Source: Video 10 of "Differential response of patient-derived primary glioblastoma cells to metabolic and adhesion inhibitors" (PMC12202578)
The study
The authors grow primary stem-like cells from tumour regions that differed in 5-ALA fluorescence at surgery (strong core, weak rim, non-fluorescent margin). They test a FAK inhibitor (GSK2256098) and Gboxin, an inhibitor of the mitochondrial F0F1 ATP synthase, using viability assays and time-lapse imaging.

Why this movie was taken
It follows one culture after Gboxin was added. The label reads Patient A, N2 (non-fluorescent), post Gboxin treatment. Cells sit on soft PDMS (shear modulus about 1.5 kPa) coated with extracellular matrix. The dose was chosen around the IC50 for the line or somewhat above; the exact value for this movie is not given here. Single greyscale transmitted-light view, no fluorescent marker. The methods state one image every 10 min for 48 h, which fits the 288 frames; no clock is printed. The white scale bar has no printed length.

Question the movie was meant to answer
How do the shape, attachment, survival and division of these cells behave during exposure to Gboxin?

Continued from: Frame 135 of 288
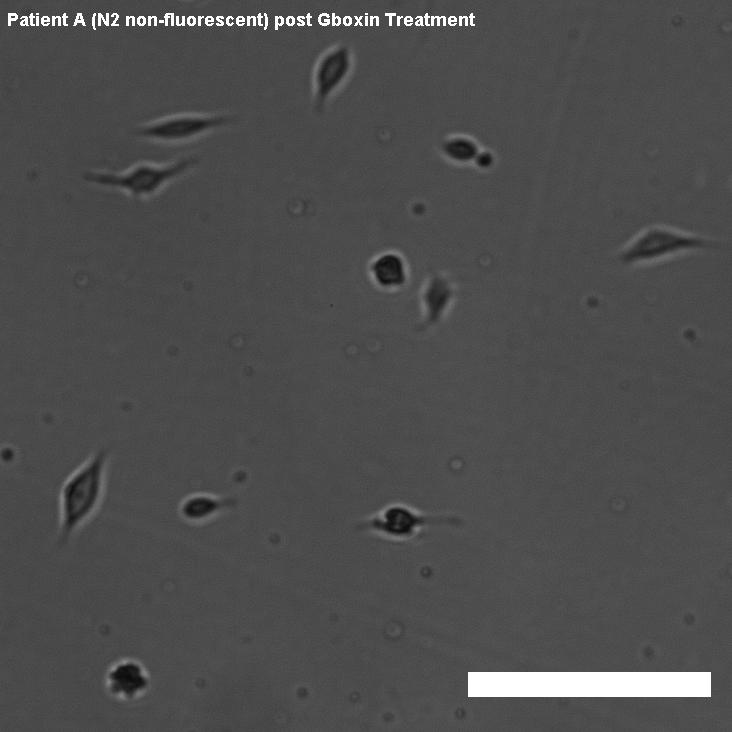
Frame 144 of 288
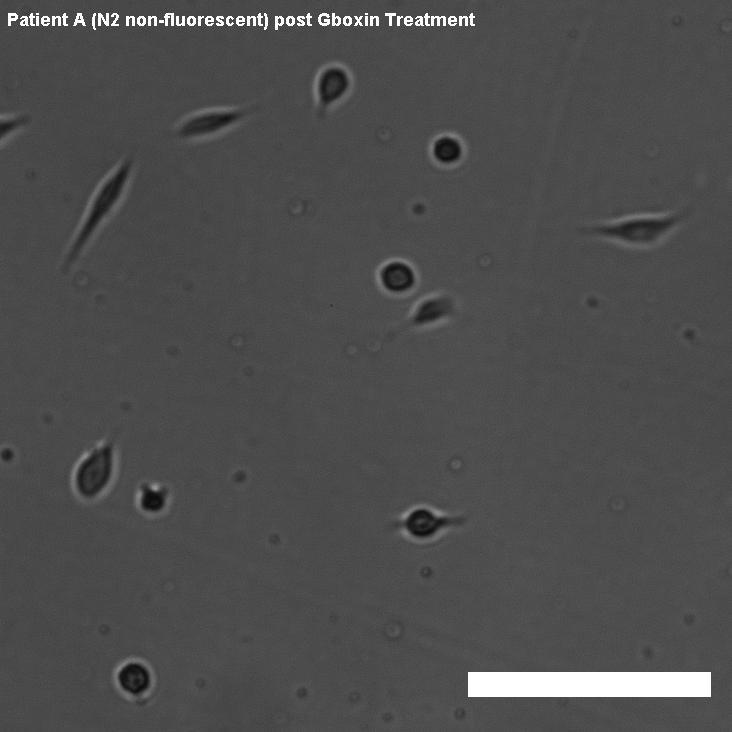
At about 23.8 h, the cells still power rapid shape changes under Gboxin, but several keep little lasting anchorage. The small lower-left cell cycles fastest: it rounds, becomes a spindle within 10 minutes, compacts, re-extends, then collapses into a budding, now pointed, ball. This argues for active contraction outpulling weak adhesions rather than exhaustion.

The many-lobed ball below it reabsorbs most of its blebs within about 40 minutes and rounds up smoothly. Apoptotic fragmentation did not follow, but without respreading its survival remains open; detachment or mitotic entry could explain the rounding.

The central ball also becomes smooth and round, so the early respreading I thought likely did not follow. The small upper cell absorbs its bud and briefly tapers, then stays round. No division is visible.

The lower-central cell loses hold on its left: that process shortens while the right tip stays in place, and its body moves toward it. The lower cell of the upper-left pair retracts, turns its axis and re-extends as a long spindle, so polarity remains adjustable. Another cell enters at the left edge.

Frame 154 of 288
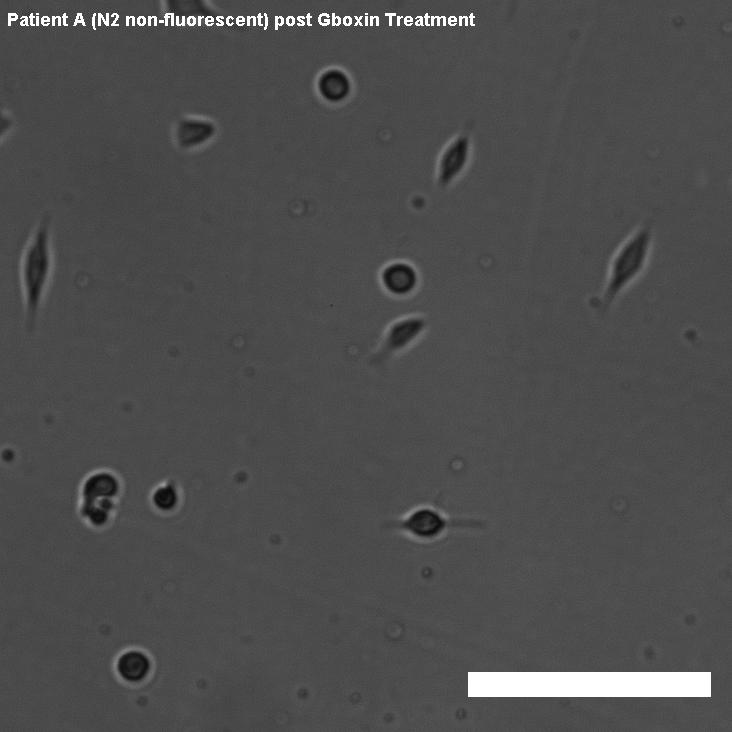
About 25.5 h into the recording, the cells still have the energy to contract and respread, but the gap between cells that re-anchor and cells that do not is widening. The lower spindle of the upper-left pair rounds within 20 minutes, then is a spindle again within about an hour, lying nearer the left edge. The small upper cell also draws out into a spindle after staying round, so that rounding was reversible. The right spindle compacts and re-extends along a new axis.

At lower left, the larger cell shortens, then collapses into a many-lobed cluster within 20 minutes. The lobes then merge into fewer, larger ones, which suggests contractile blebbing, though early apoptosis remains possible. Its small neighbour only buds and rounds, so its fast spreading cycle has stopped, and lasting detachment or decline is now more likely.

The central ball briefly becomes pointed but rounds again, and the lowest cell stays smooth and undivided. The uppermost cell has joined them, from detachment or mitotic entry. The lower-central cell lengthens both thin processes, regaining hold on its left.

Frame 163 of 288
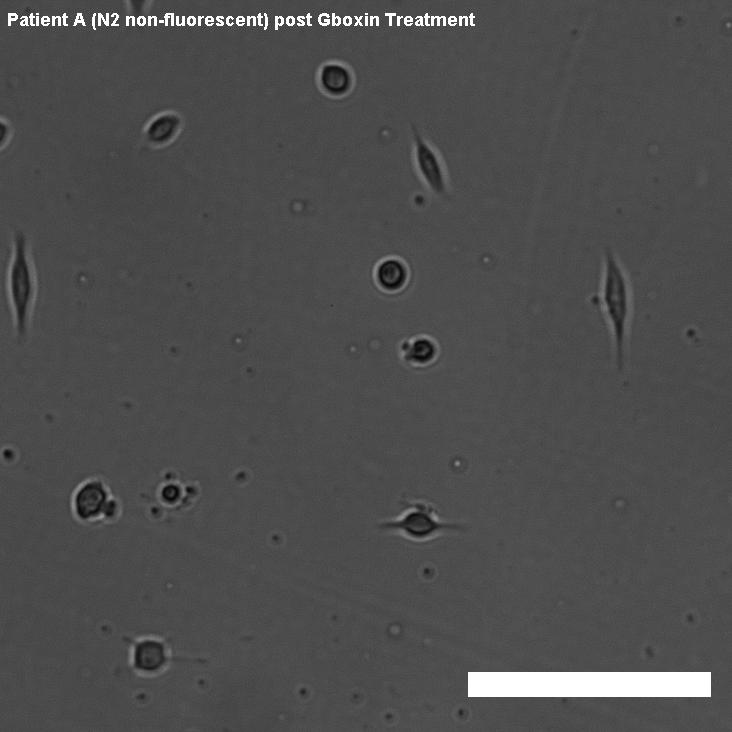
About 27 h into the recording, the small lower-left cell gives the first strong evidence of death. After its spreading cycles stopped, it buds on several sides, and a shrunken core is now ringed by small, apparently separate bodies, a state lasting over an hour without reabsorption. Apoptosis fits best, although no death marker confirms it and one cell cannot tie it to Gboxin.

Budding alone still does not predict this fate. The triangular upper-left cell collapses into a ball with stalked buds within 20 minutes, then respreads within an hour. The larger lower-left cell briefly grows pointed and merges most of its lobes, so its contractility persists without stable anchorage.

The lowest cell extends thin processes without dividing, so its smooth rounding was probably detachment, though mitotic slippage remains possible. The central ball turns angular, touches its lower neighbour, then rounds again undivided. That neighbour stretches into a long spindle and collapses into a budding ball within 20 minutes. The upper and right spindles stay anchored while changing axis, so the cells' fates are diverging.

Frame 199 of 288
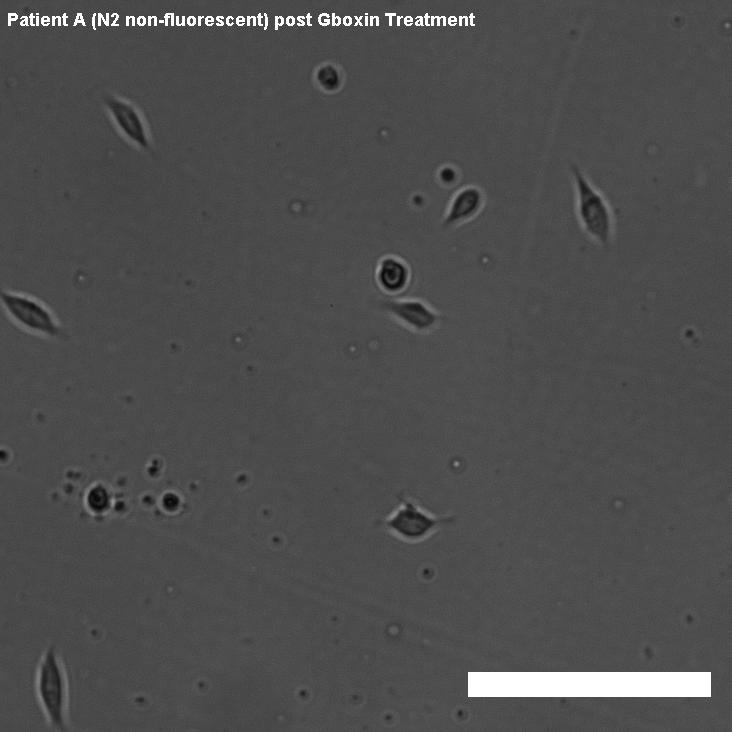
At about 33 h, three cells are probably dead. The larger cell at lower left smooths briefly, then by about 29 h breaks into many small bodies around its core. It does not reabsorb them as in earlier blebbing, and the core is now shrunken amid scattered remnants. Its small neighbour's core has stayed shrunken for six hours, strengthening the apoptosis reading. The uppermost ball dies differently. At about 30 h it loses roughly a third of its footprint and most of its refractile rim within about 20 minutes, sheds no fragments, and has not moved since. Sudden collapse fits membrane failure or rapid volume loss better than fragmenting apoptosis.

Other cells retain the energy to recover. The central ball's lower neighbour stays round for over three hours, then respreads into a spindle. The lowest cell extends a long process and migrates as a spindle without visible division, making lost adhesion likelier than mitosis. The upper-left cell rounds with buds and respreads.

The small upper cell retracts, and a dark body parts from it, probably a shed cytoplasmic fragment because it is too small for a typical daughter. The central ball remains undivided, while the lower-central cell shortens its processes without losing its place. Survival under Gboxin is thus uneven, though without an untreated control in this movie the deaths cannot be assigned to it.

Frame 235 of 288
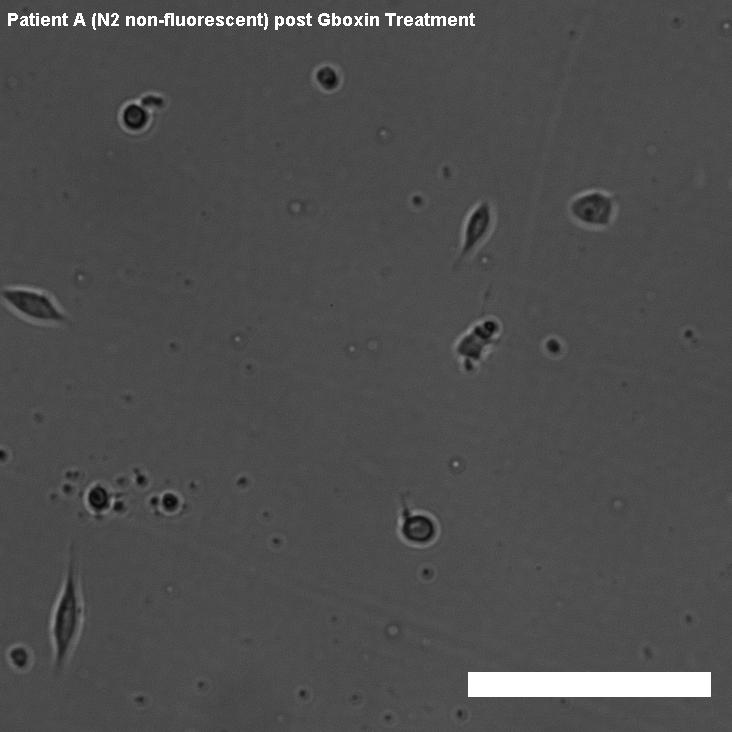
By about 39 h, the long-rounded central ball has probably died, the fourth likely death here. It shrinks within about 10 minutes near 34 h and is reduced to dark lobes against its spindle neighbour 20 minutes later; fragments scatter from about 37 h. Apoptosis after lost anchorage fits; death after stalled mitosis remains possible. The neighbour rounds, then flattens and moves with dark bodies still attached. They may be adhering remnants, material being engulfed or its own blebs.

Long-lasting anchorage is also failing. The lower-central cell withdraws its right process over about two hours, then rounds over two more, keeping one thin process. The upper-left cell collapses into a ball with a stalked bud, respreads into a spindle after about an hour and a half, then collapses again half an hour later and has been a budded ball for an hour. Its contractility recovers, but each hold is brief.

Other cells still power movement: the small upper cell rounds, respreads within about an hour and a half and migrates, the lowest repolarises and advances, and the right spindle changes axis, then compacts. The small upper cell's former dark companion shrivels, supporting a shed fragment. The uppermost ball is unchanged nine hours after its collapse, so its death looks certain enough to count.

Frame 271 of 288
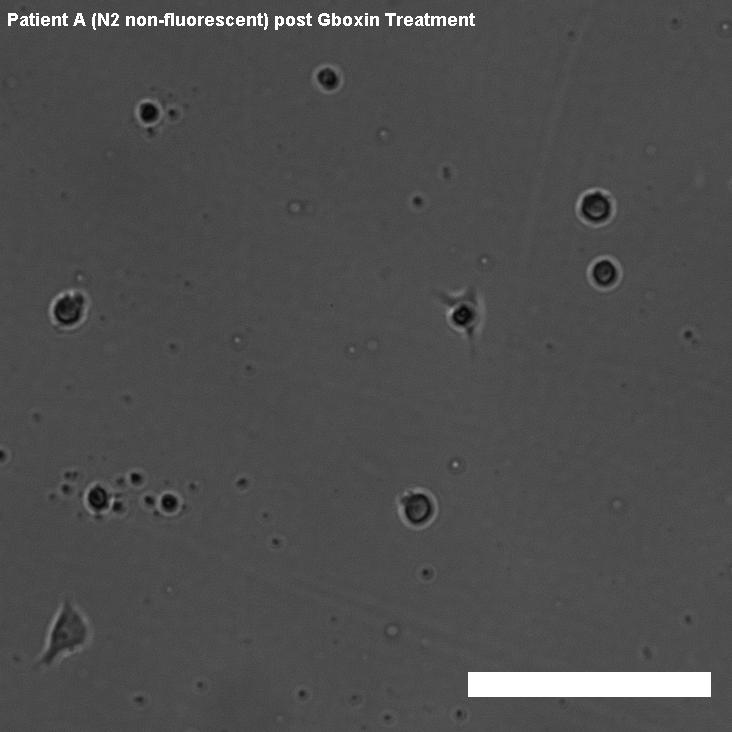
At about 45 h, the upper-left cell is probably the fifth death. It re-anchors once more, holding thin processes for over an hour from about 39.7 h and ending as a flat triangle, then collapses within 10 minutes and buds. By about 42.3 h it is a shrunken core among small bodies that it does not reabsorb over the next three hours, which fits apoptosis after a last hold failed.

Anchorage is now held by few cells: five were spread at the last note, and only two are now. The left-edge cell compacts over hours, then becomes a blebbing ball. The right cell rounds within the last hour. The small upper cell stays round for over two hours, stretches into a long spindle and collapses toward its right tip. Detachment or mitotic entry could explain these late roundings. The lower-central cell loses its thin process and stays round.

Recovery still occurs. The lowest cell stays round for about three hours, then flattens undivided, favouring lost adhesion. The central cell rounds, becomes two-lobed and respreads with a dark body still over it, making adhering or engulfed remnants likelier than its own blebs, though early condensation is possible.

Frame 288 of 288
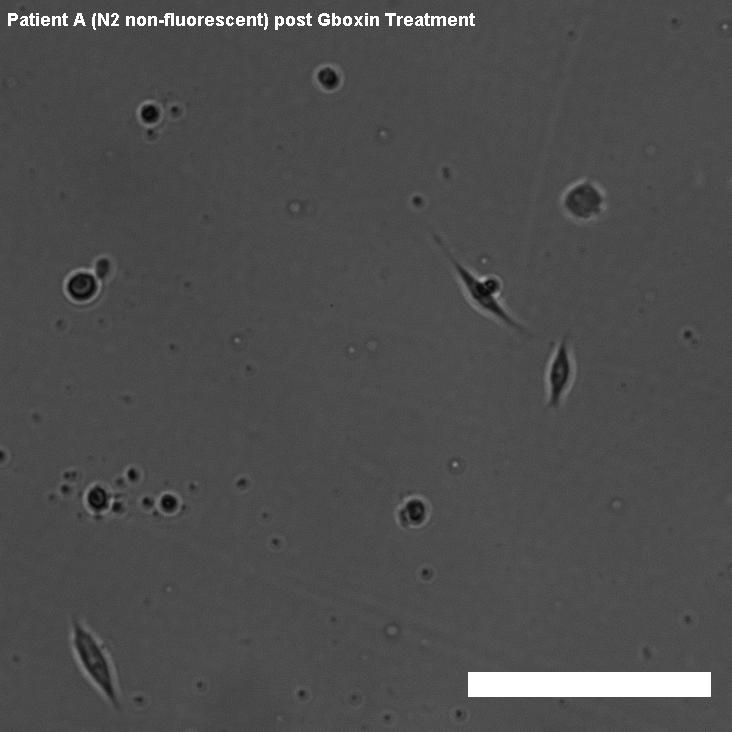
At the end of the recording, about 48 h, Gboxin-exposed survivors still power rapid respreading, but the lower-central cell is probably the sixth death. Its body shrinks within about 30 minutes to a small lobed remnant that stays unchanged for nearly two hours. Like the uppermost ball it collapses without scattering fragments, so rapid volume loss after lost anchorage fits, with apoptosis also possible.

The two round right-hand cells respread without dividing, so detachment explains their rounding better than mitosis. The lower becomes a spindle within 30 minutes and migrates away. The upper buds, flattens and apparently reabsorbs its dark lobe, ending pale and broad; respreading is likeliest, but early membrane failure cannot be excluded.

The central cell repeatedly stretches and compacts while its dark bodies persist beside it, making early condensation unlikely and favouring adhering or engulfed remnants. The left-edge cell flattens, then rounds within 30 minutes and extrudes a bud too small for a typical daughter. The lowest migrates as a spindle.

Survival remains uneven, and without an untreated control in this movie the deaths cannot be assigned to Gboxin.

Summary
Glioblastoma cells spread by binding matrix through integrins and pulling on those adhesions with actomyosin, which costs ATP. Gboxin blocks the mitochondrial synthase that makes part of that ATP; in other glioblastoma cells its analogue S-Gboxin raises glycolysis and slows migration (PMC13066480). Of seven initial cells, six are compact, but most build adhesions and polarise by about 4 h. One cell divides by 5.7 h. Another divides at about 16 h, its daughters respreading only near 19 h and separating by 22 h, and an unequal pair probably forms by 19 h. Throughout, cells stretch, lose hold, round, bleb and often respread within an hour, so contraction outlasts stable anchorage. From about 24 h, fates diverge. Six cells probably die: two at lower left by 27 and 29 h, the uppermost ball at 30 h, the central ball at 34 h, the upper-left cell by 42 h and the lower-central cell by 47 h. Three spindles remain at the end, with one pale spread cell and one round budding cell.

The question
The movie answers partly. Shape and attachment are clear: cells keep remodelling, but anchorage is often brief and reversible (frames 1–24, 85–154, 216–250). Division is possible early in exposure (frames 24–35, 84–135), but I saw no clear division after about 20 h. The second division may be slow: two hours round and about three more before its daughters respread, against about 50 and 40 minutes for the first. Few cells and migration across the edges prevent a rate or proof of arrest. Survival is uneven: six probable deaths, judged by lasting shrinkage, half with clouds of fragments (frames 155–288), while several cells still spread and migrate at 48 h. No death marker confirms apoptosis. This movie has no untreated control. A shorter recording of this patient's untreated N1 culture shows the same rounding and respreading, and two divisions, without death; in N1 under Gboxin every cell left in clear view ends shrunken. Weak anchorage alone is therefore not a drug effect. The deaths may be, but lines, doses and recording lengths are not matched.

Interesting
1. Blebbing does not predict death; lasting failure to respread does so better, though imperfectly. Cells reabsorb large blebs and recover (frames 92–117), whereas most deaths follow rounding. Death takes two forms: three cells break into many bodies, the others collapse within 10 to 30 minutes without an immediate cloud. This could be apoptosis and lytic death, or early and late views of one process. Anoikis or decline could come first. The pattern is fairly sure, its cause is not. Caspase, membrane-integrity and ATP reporters, on softer and stiffer gels with and without Gboxin, would order the events.

2. The first cell to die, at 27 h, is probably the small daughter of the unequal 19 h pair. Rounded, it holds about half its sister's estimated volume, and the two together roughly match the mother ball. Unequal inheritance of mitochondria could shorten survival; it might even be a large fragment without a nucleus. Confidence is low: one cell, tracked through a contact. Nuclear and mitochondrial labels with lineage tracking could test this.

3. The central cell carries dark bodies from its probably dead neighbour for hours (frames 206–288), suggesting sticking or engulfment. Persistent association is likely, engulfment a guess. Differently labelled cells, a pH-sensitive dye and confocal sections would distinguish them.

